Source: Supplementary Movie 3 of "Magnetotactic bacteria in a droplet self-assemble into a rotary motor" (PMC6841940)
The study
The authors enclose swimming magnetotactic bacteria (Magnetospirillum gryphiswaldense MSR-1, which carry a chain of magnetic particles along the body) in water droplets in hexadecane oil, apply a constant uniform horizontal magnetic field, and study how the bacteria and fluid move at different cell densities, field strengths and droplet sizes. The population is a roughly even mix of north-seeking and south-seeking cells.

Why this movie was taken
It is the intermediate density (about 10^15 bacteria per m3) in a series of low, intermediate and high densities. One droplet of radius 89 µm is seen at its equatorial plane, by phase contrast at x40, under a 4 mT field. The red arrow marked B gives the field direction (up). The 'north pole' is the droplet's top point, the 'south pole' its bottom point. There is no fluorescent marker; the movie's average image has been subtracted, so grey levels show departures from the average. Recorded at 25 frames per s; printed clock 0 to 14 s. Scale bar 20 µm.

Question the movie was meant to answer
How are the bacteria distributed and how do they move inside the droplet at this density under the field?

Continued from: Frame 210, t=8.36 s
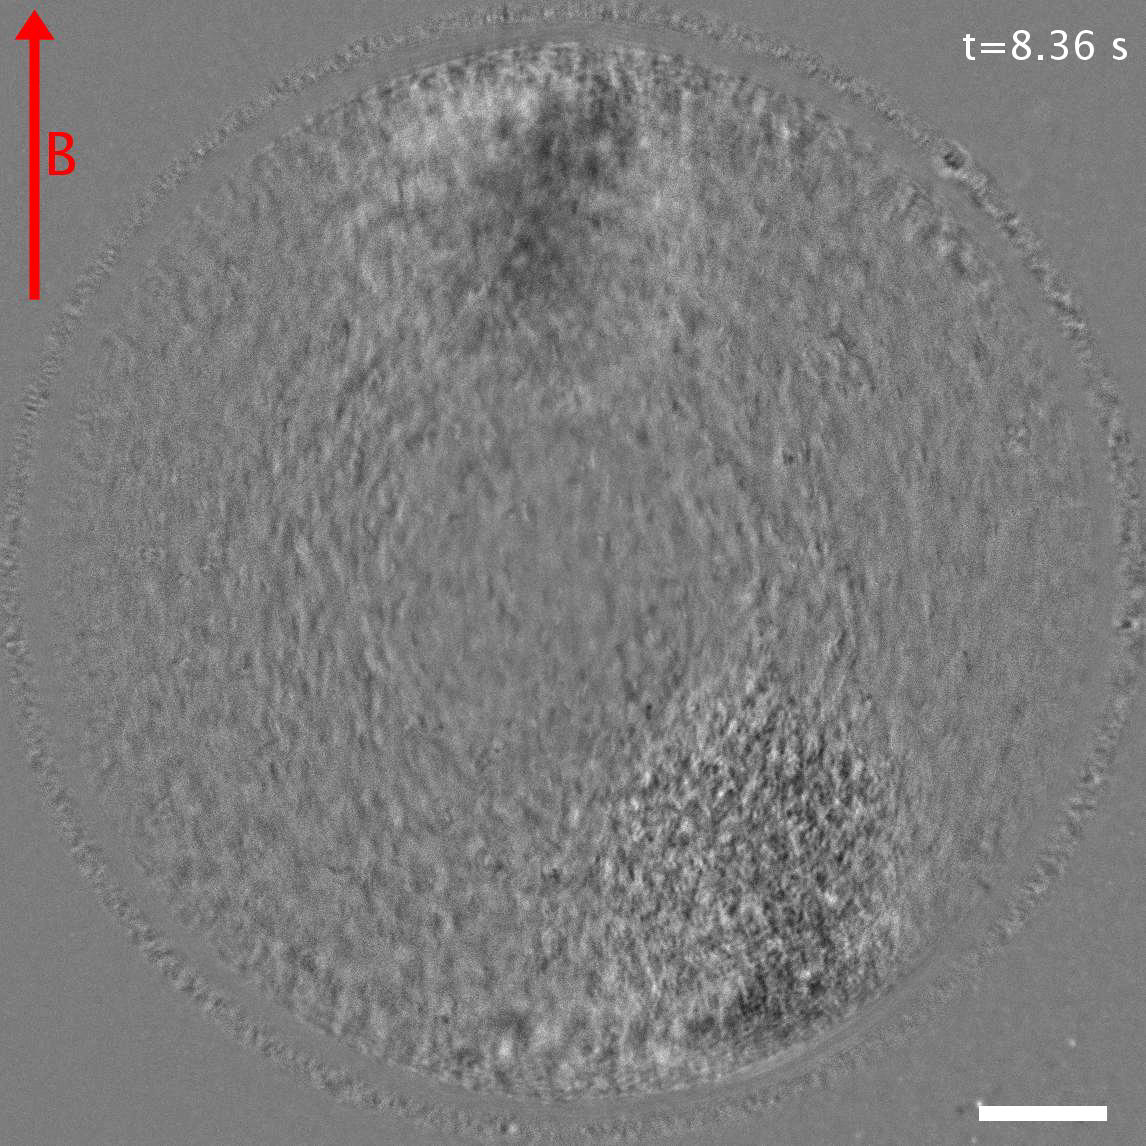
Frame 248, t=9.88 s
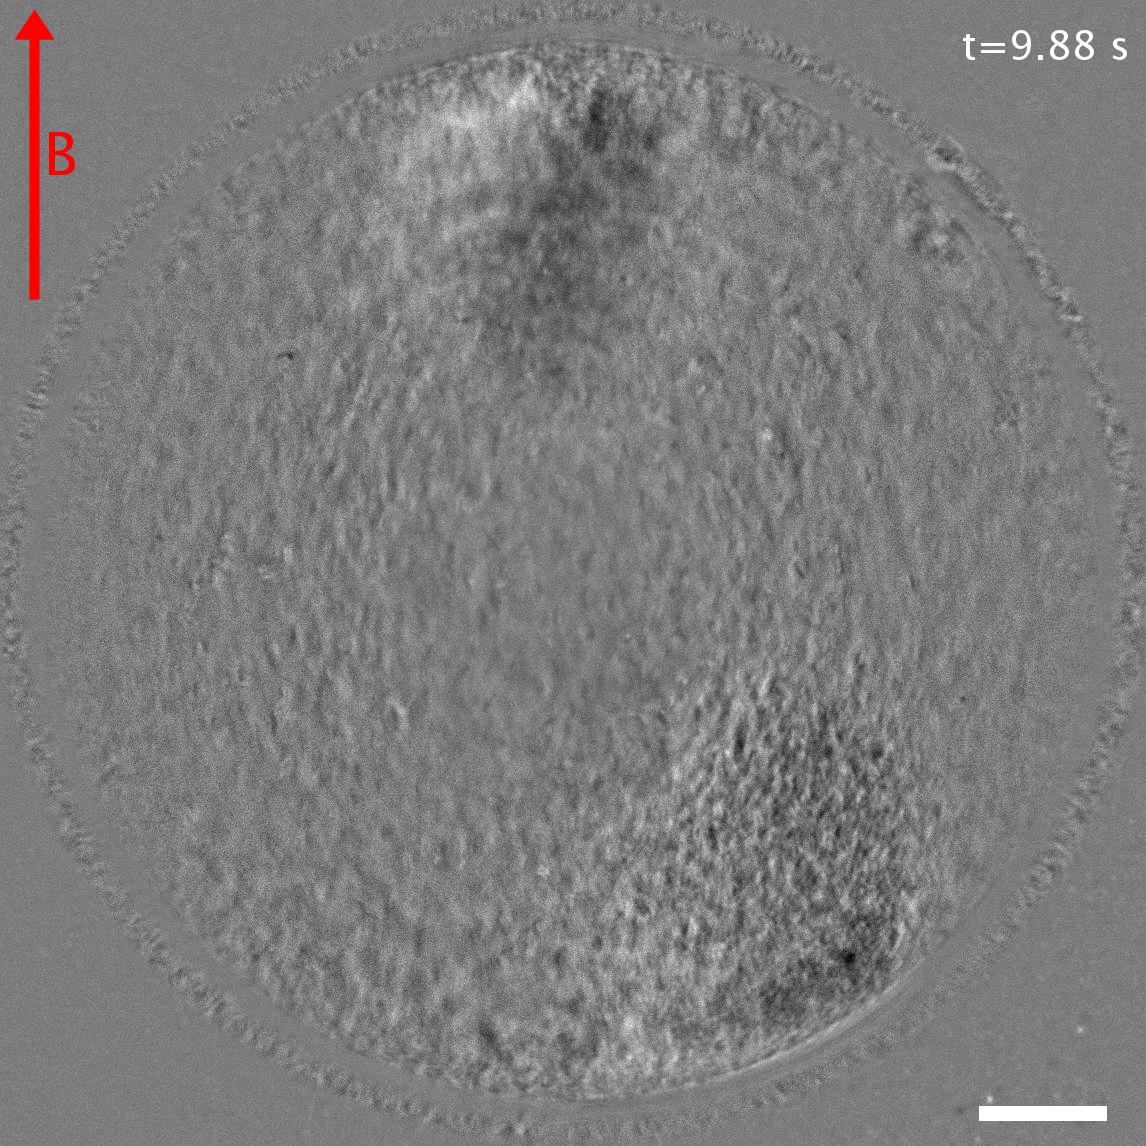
The south-seekers keep travelling along the right-hand wall, their crowd moving a further 5 to 8 µm from its pole. They gather near the interface there as a slanted dark band, which lengthens along the wall as its leading end advances somewhat more than its pole-side end. Their jet is failing, though: inward transport in the crowd has fallen to about 4 to 6 µm/s, while cells still stream down its pole side at about 8 µm/s. With intake exceeding the visible return, cells probably pile up in the band, unless the jet has tilted out of the focal plane. Streaks along the crowd's inner face lie parallel to the rim of the quiet centre, as expected if shear turns those cells off the field. The magnetic torque resisting that tilt could be passed to the fluid and help power the circulation.

The north-seekers shift about 5 µm the same way, their wall end now clearly right of the pole, with a broader tail reaching inward and left. Rightward wall transport of 6 to 7 µm/s carries them, and an inward jet of 5 to 7 µm/s drains the wall end into the tail. The early opposite offsets are therefore lost at the wall: only the south-seekers have kept theirs. Counterclockwise transport around the centre continues but slows slightly, to between 1 and 2 µm/s.

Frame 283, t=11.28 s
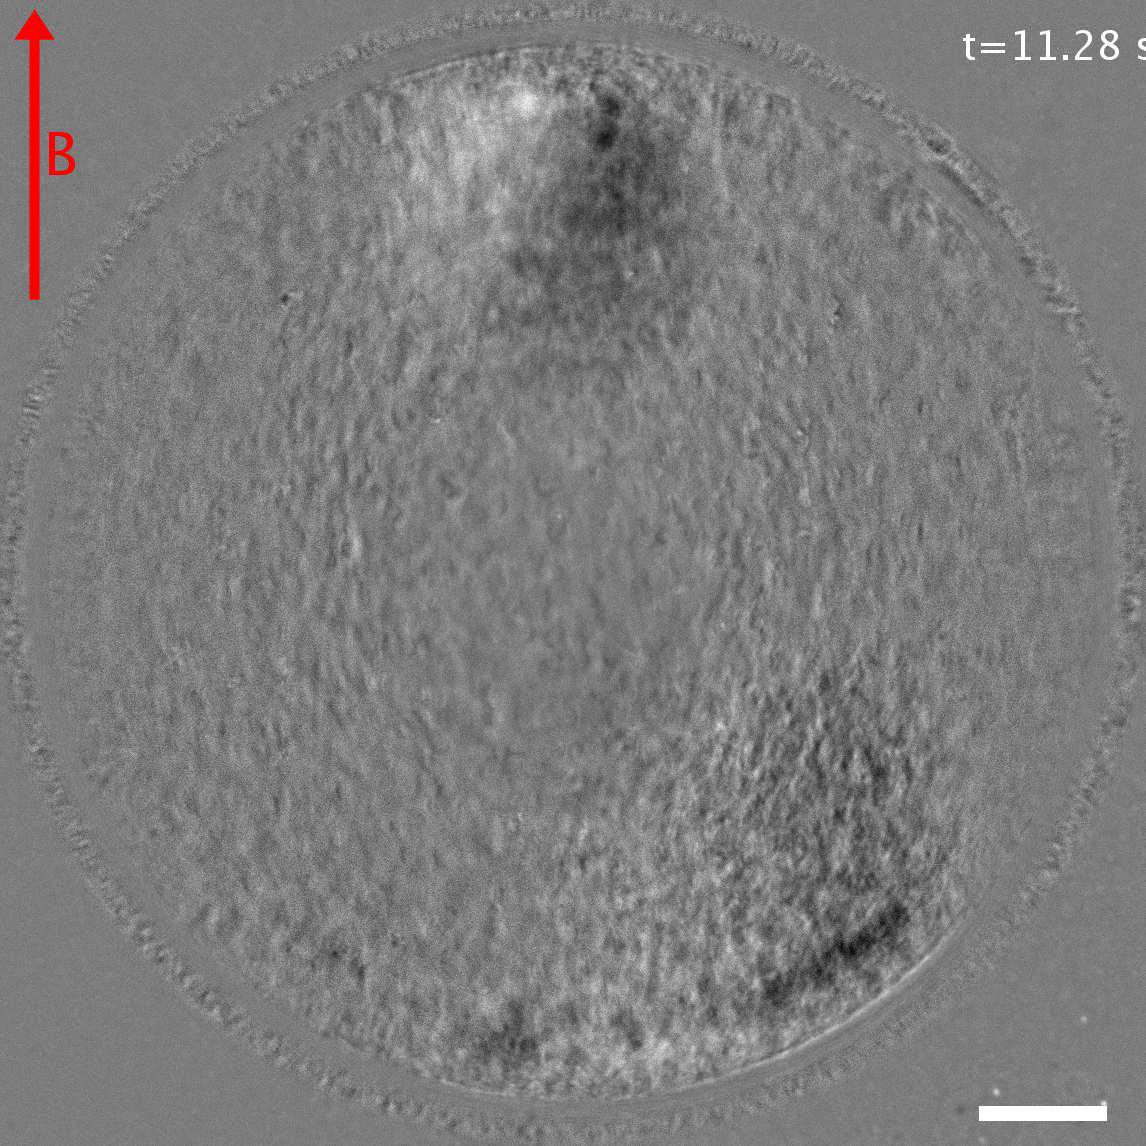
South-seekers condense beside the right-hand wall as their jet disappears from view. The crowd's outer cells form a thin, slanted band parallel to the interface but roughly 10 µm inside it, and its leading end advances only a few micrometres. Cells stream down the crowd's pole side toward the wall at about 8 µm/s, yet the crowd itself no longer shows net inward transport. Wallward swimming is probably packing the band, while the returning flow has weakened or left the focal plane. The crowd's inner part also shifts right by about 3 µm, its inner face still following the curved streaks around the quiet centre. Late in the interval, a dark clump strengthens just left of the south pole. It may be newly arriving south-seekers starting to refill the vacated pole, but similar clumps faded earlier.

North-seekers straighten up: their wall end barely moves, but their inner tail swings about 5 µm right, so the plume lies closer to the field. Their jet remains active, with cells climbing the left side and running right along the wall at about 7 µm/s, then heading inward at a similar speed. A steadier jet from a fixed wall point would straighten the plume in this way.

The counterclockwise transport around the centre falls below 1 µm/s as the southern jet fails, which supports that jet as its main driver.

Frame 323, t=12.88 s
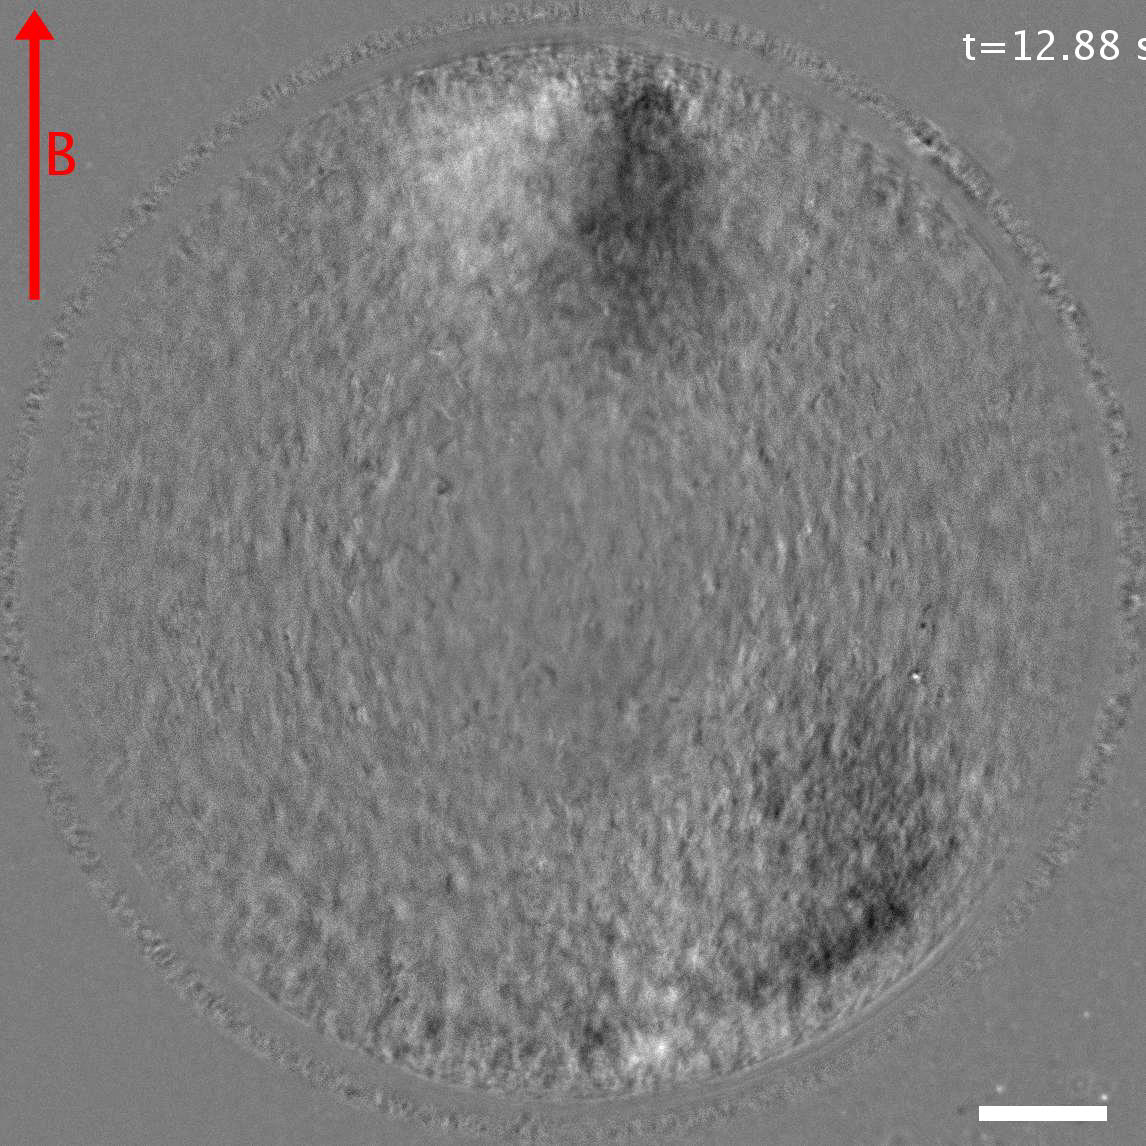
The south-seekers keep sliding along the right-hand wall, but their condensed band is now loosening. Its leading end climbs about 8 µm farther from the south pole, while the sharp slanted band becomes thicker and more ragged by the end. Cells still descend the crowd's pole side at about 6 µm/s, but no inward jet returns from the crowd in this plane, and its fine grain softens, so it may be moving out of focus. The dark clump left of the south pole breaks up while a bright gap opens just right of it and persists, so the vacated pole has not yet refilled.

The north-seekers gather into a denser plume lying almost along the field, about 10 µm right of the north pole. Moving past the pole means return by alignment alone cannot explain their drift; cells climb the left side at about 7 µm/s and run rightward along the wall at about 6 µm/s, so local flow carries the crowd while a jet of about 5 µm/s sends cells back inward.

Circulation around the centre has almost stopped: net transport falls below 0.5 µm/s, although the northern recirculation stays brisk. Curved streaks persist, so they show how cells are tilted or arranged and cannot by themselves prove that the droplet is turning. Without a strong southern jet, the magnetic torque of tilted cells is evidently too weak to sustain rotation here.

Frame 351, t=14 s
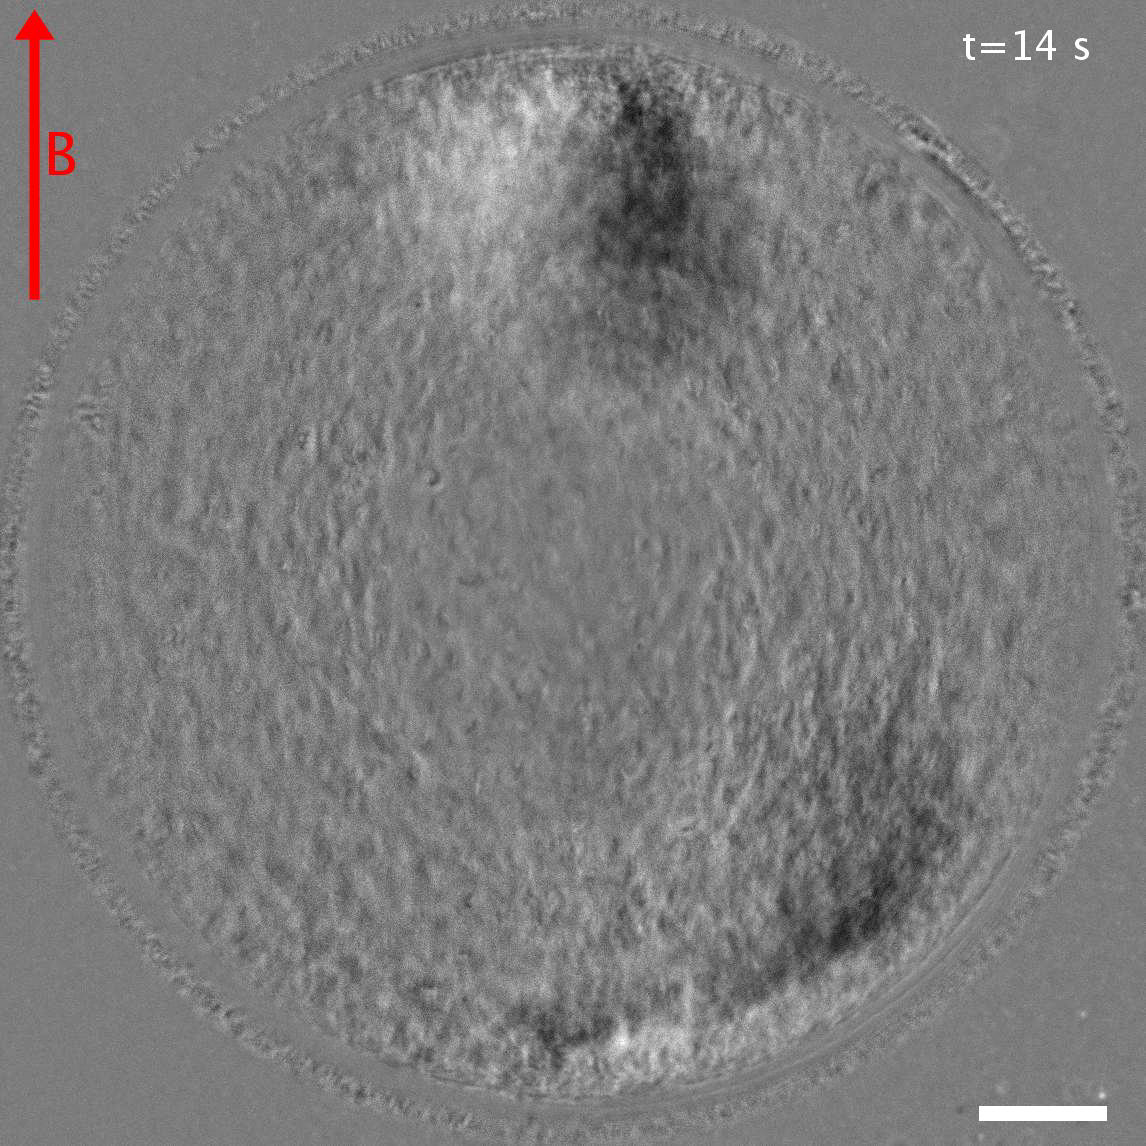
The south-seekers now spread along the interface rather than sliding as a unit. Their leading end climbs another 4 to 6 µm up the right-hand wall while the trailing end hardly moves, and the wall layer thickens. Net transport within the crowd is now slightly wallward, so cells keep arriving with no visible jet to remove them; the grain has also softened, and a jet outside the focal plane cannot be excluded. A thin bridge of cells briefly links the layer to a clump left of the south pole. The bridge breaks, but the clump flickers and lasts, and grain beside it moves inward at 4 to 5 µm/s. Refilling near the pole, perhaps with a new small outflow, was therefore dismissed too early.

The north-seekers' wall end holds its place as the plume darkens, and its inner part swings a few micrometres right and broadens, suggesting continued recruitment. Cells still climb its left side at about 7 µm/s, cross the wall rightward at about 6 µm/s and return inward at 4 to 7 µm/s.

Net rotation around the quiet centre is now indistinguishable from zero. The movie therefore ends with mobile, unequal, still separate polar crowds, an active recirculation at the north, and a southern one that has lost the jet which earlier turned the lower droplet counterclockwise.

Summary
Magnetosome chains turn MSR-1 cells along the uniform field, flagella propel them, and the interface stops them. Known magnetotaxis predicts north-seekers at the north pole and south-seekers at the south; two separate crowds fit this throughout. Each is a deep plume because it acts as a jet. Cells come down one side, run along the wall and are carried back inward, most strongly in the south at first (12 to 16 µm/s to 3.52 s) and at 5 to 8 µm/s in the north from about 3.5 s.

From 0 to 3.52 s the crowds sat offset, northern left and southern right. The southern crowd then travelled along the right-hand wall, about 40 µm over the movie (roughly 3 µm/s), condensed into a slanted band by 11.28 s, and spread by 14 s. The northern crowd crossed its pole around 8.36 s and ended about 12 µm to its right, having moved roughly 25 µm.

Wall transport is mostly rightward at both poles, which explains why both crowds drift the same way: the southern loop turns counterclockwise and the northern one clockwise. The larger southern loop turned the lower droplet and centre at 2 to 3 µm/s, then faded to nothing by 12 to 14 s as the southern jet disappeared.

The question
At this density the bacteria gather in two unstable polar plumes that expel cells inward and recirculate them, while the plumes wander, deform and leave their poles. The 0, 3.52, 8.36, 11.28 and 14 s frames show the wandering clearly, with the southern crowd displaced farther than the northern. The flanks hold field-aligned streaks, swimming cells that move both ways, and no crowd enters the quiet centre.

The movie answers the question well for net transport and crowd position. It does not separate swimming from fluid flow, and cell polarity is assumed. Average subtraction removes steady accumulation, but the grain, which does not depend on it, also shows the southern crowd's edge moving over 30 µm. For comparison, the study's low-density droplet (Supplementary Movie 2) has polar crowds with almost no net circulation, while the high-density one (Supplementary Movie 4) turns as a whole at about 4 to 5 µm/s. Collective flow thus appears with density, though these droplets also differ in radius.

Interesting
First, the jets run against the cells' expected swimming direction. In another magnetotactic species, cells held at a wall push fluid off it, draw fluid in along it, and form plumes that carry cells backward (PMC7419309). The same pump fits here, but this movie cannot show which way the carried cells point. My confidence is high for the transport and moderate for the cause. Tracer particles and sparse fluorescent cells would test it.

Second, circulation fades while curved streaks remain and the northern jet stays active. The southern jet therefore seems to drive most of the rotation, and streak shape is a poor guide to flow. My confidence is moderate, because the jet may have left the focal plane rather than stopped. Both plumes lose their sharp grain, the northern one from about 3.52 s and the southern one by 14 s, as crowds wandering in depth would. Fast imaging at several depths would decide.

Third, the southern dark band at 11.28 and 14 s lies about 10 µm inside the interface, with textured cells between. Outward-pumped fluid could hold cells off the wall, but average subtraction or refraction near the interface could create the gap. My confidence is low. Unsubtracted images would test it.

